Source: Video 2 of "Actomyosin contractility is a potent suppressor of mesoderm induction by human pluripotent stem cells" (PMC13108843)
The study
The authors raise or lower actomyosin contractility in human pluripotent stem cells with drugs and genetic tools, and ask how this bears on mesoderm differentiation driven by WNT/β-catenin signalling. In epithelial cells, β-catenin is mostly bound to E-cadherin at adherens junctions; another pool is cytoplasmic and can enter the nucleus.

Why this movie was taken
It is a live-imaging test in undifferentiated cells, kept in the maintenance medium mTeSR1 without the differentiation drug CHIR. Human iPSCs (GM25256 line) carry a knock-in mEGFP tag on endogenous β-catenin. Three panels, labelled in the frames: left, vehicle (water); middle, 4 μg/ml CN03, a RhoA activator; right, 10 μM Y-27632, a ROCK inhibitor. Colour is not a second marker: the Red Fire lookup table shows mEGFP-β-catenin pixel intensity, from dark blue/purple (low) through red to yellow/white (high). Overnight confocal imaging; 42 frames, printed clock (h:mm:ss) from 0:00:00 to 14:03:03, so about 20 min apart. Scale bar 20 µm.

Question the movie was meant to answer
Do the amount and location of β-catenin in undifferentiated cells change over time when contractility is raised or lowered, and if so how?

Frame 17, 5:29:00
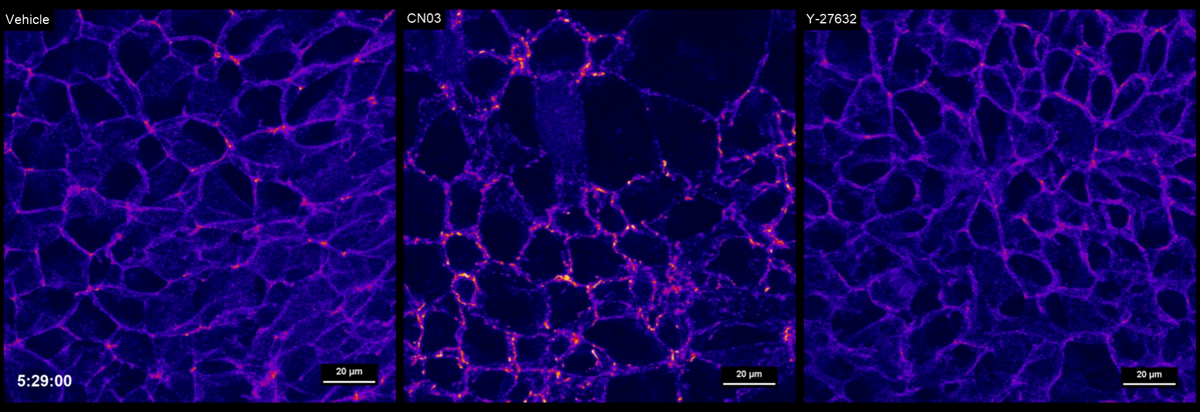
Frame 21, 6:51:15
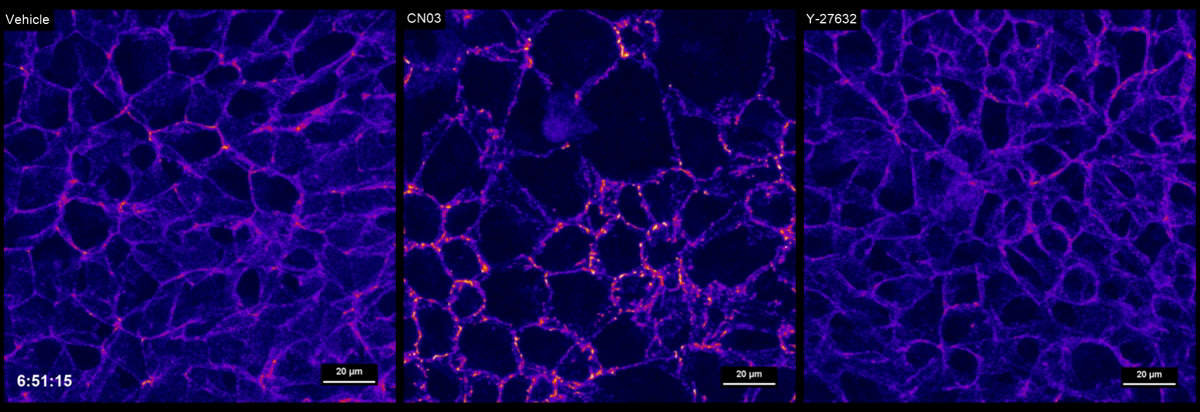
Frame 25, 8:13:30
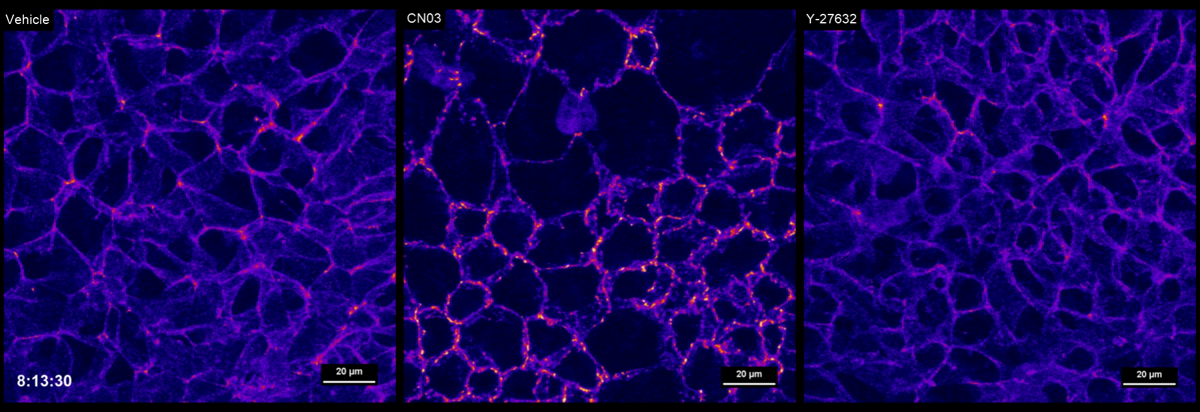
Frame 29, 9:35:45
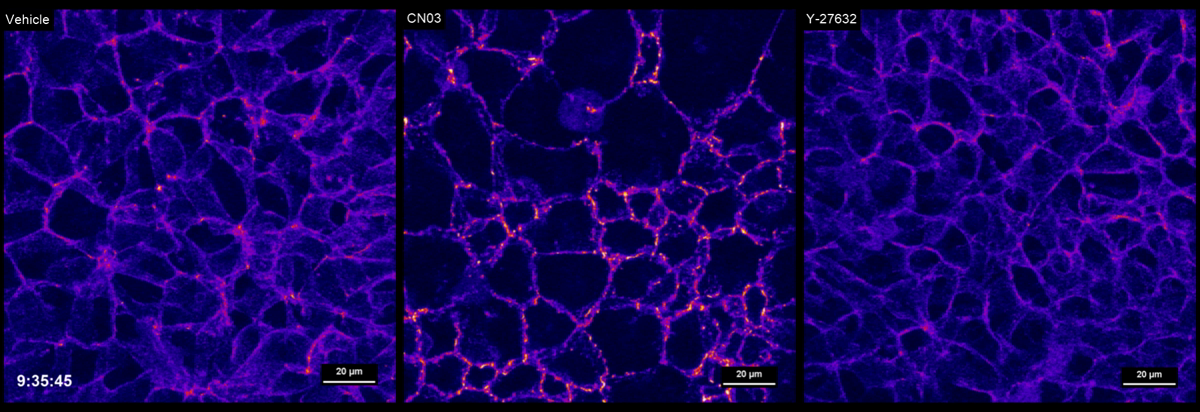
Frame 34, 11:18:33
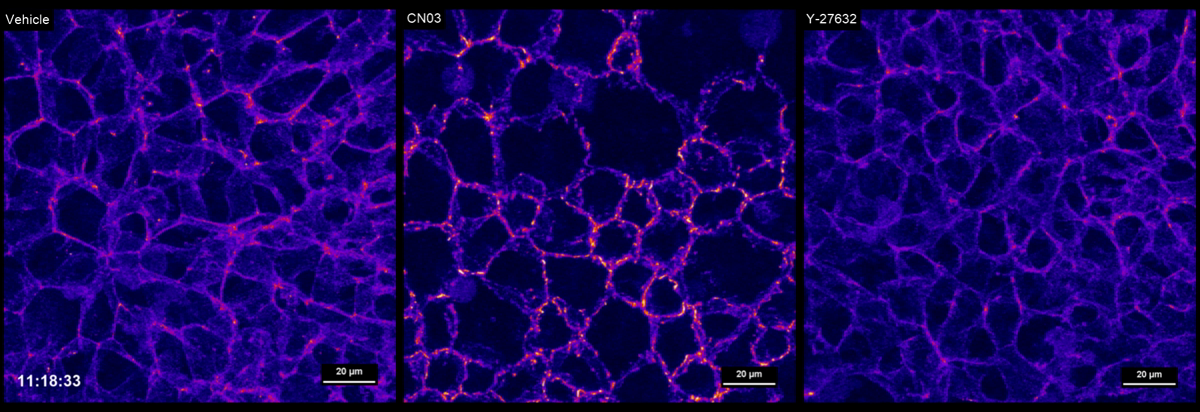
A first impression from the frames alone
Neighbour contacts end in bright β-catenin tips at the leaving cell, then close over it. From frame 18 a thin beaded contact below the hazy cell ends freely with a bright spot at its tip. A second contact with a bright end reaches the upper pole. The hazy cell itself has almost no junctional outline, so it seems to have lost its β-catenin-rich contacts before it was covered. The upper tip moves inside the body's outline in frames 25-30, and by frames 34-36 beaded borders run across the site. This looks like slow, hours-long zippering from two opposed tips rather than a closed ring tightening. That differs from the purse-string usually described for extrusion and from the ring cell in the same field.

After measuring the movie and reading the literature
Neighbours' contacts meet at a departing stem cell
In one stem cell that appears to leave a sheet treated with a RhoA activator, the cell's own adhesion signal fades while its neighbours' contacts stay bright where they meet it, so ordinary junction corners look like loose tips until the neighbours join up.

What cannot be tested comes first: no Z-stack, actomyosin or death marker is available, so extrusion, its direction and its mechanism are inferences from one beta-catenin image series.

In the CN03 panel one large cell turns diffuse at frames 15-16, contracts, and is a round hazy disc by frames 23-24. Its outline fades while neighbour contacts stay bright and end at it. The border scan agrees, but its control contact also dimmed. In frames 18-22 strong ridges cover at most about a fifth of the measured edge; at frames 24-25 up to half, mostly faint and on an incomplete segmentation. So there is no strong continuous beta-catenin ring, but a weak or partial one is not excluded.

The first reader's arrangement is real; the reading needs correction. The 'free tips' are vertices. The lower one is a neighbour-neighbour contact that reached the cell before it rounded, and by frames 22-24 each pole is a V of two contacts. Tips of 116-209 overlap ordinary branch points (medians 152-161), although they are brighter than other skeleton ends (109-121).

Steady zippering does not fit. The poles approach from 29 to 16 µm in frames 18-23, as the cell contracts, then stay at 12.8-14.3 µm in frames 27-34. A dotted line at 34-35 is followed by a gap at 36, and borders join only at 37-39. A focus excursion at frames 31-33 weakens late claims: flat-cell junction signal halves and the disc barely changes. This may mean different depths, but a thick body also tolerates defocus better. The disc also grows in frames 29-33, which simple shrinkage of a dying cell does not predict.

Counts: of three hazy bodies, two show neighbours converging and joining (one by eye only), one shows the two-pole plateau, and one drifts over an intact contact. The two-tip stage repeats in 0 of 2 other movies; Video 3 vehicle has one coarse likeness, resolved within 1.5 h. Vehicle and Y-27632 panels were judged by eye only, since the detector failed.

The paper does not mention extrusion; Fig. S6C shows only first and last times. Discontinuous cables, reduced E-cadherin and E-cadherin at tips of surrounding contacts are published for MDCK (PMC7810754), and catenin redistribution in apoptotic epithelium is known (PMC2657781). I judge this probably an ordinary extrusion; only the setting, and a one-cell plateau, are left as new.

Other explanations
1. Purse-string, full or partial, unlabelled by beta-catenin or at another depth: not testable here. Up to half of edge sectors carried some ridge at f24-25. About 40% that some cable exists; compatible with the main explanation.
2. Two-tip zippering by protrusions or tip motors: the dotted line between poles at f34-35 is for it; the 2.4 h plateau, the gap at f36 and ordinary vertex brightness are against. About 12%.
3. Focus or tilt alone: a real excursion touches f31-33, but convergence in f18-26 occurs with near-steady CN03 mean signal, 99-106. About 10% as the full account.
4. Loose rounded cell drifting over an intact contact: fits the upper-right disc at f33-34. Not the central cell, followed from in-sheet polygon to disc.
5. Mitotic rounding: round for over 3 h, no daughters seen; under 5%.
6. A live cell rounding within or above the sheet without dying: the growing disc fits; not separable from a dying one without a marker.

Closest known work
Nearest: PMC7810754 (passages opened; Nat Commun 2021, MDCK). Same: extrusion without a uniform ring (discontinuous actomyosin cables plus basal lamellipodia), reduced E-cadherin between dying cell and neighbours, and E-cadherin accumulation at the tips of surrounding cell-cell junctions (its Fig. 6a, laser-induced, non-adhesive patch, where a cable does form). Left as new: only the setting (hiPSC, RhoA activator, endogenous beta-catenin) and the hours-long plateau, in one cell.
PMC2657781 (passages opened): Drosophila apoptotic epithelium; caspase cleavage of Armadillo/beta-catenin and redistribution of cadherin/catenins from membrane to cytoplasm. Same: outline loss with rounding. Differs: fly embryo, fixed, no neighbour tips.
PMC12324399 (search only): transient rosettes at the base of mitotic cells. PMC10323232 (search only): automatic recognition of extrusions from cell contours.

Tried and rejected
Median-filter body segmentation merged junctions. Opening-based segmentation failed at f23, f28, f36-37, merged cells at f15-17 and f34-35, and caught only a core at f24-26. Automatic hazy-body counts flagged many false regions in every panel, so no control-panel count is claimed. A check returned nothing; rerun as 33. The border-loss scan has a weak control. A search for RhoA-driven extrusion gave no closer paper. Withdrawn from my first version: strong signal at both poles of the edge profile. At f21-25 only the lower pole reaches 116-134; upper sectors are 26-36 at f24-25.

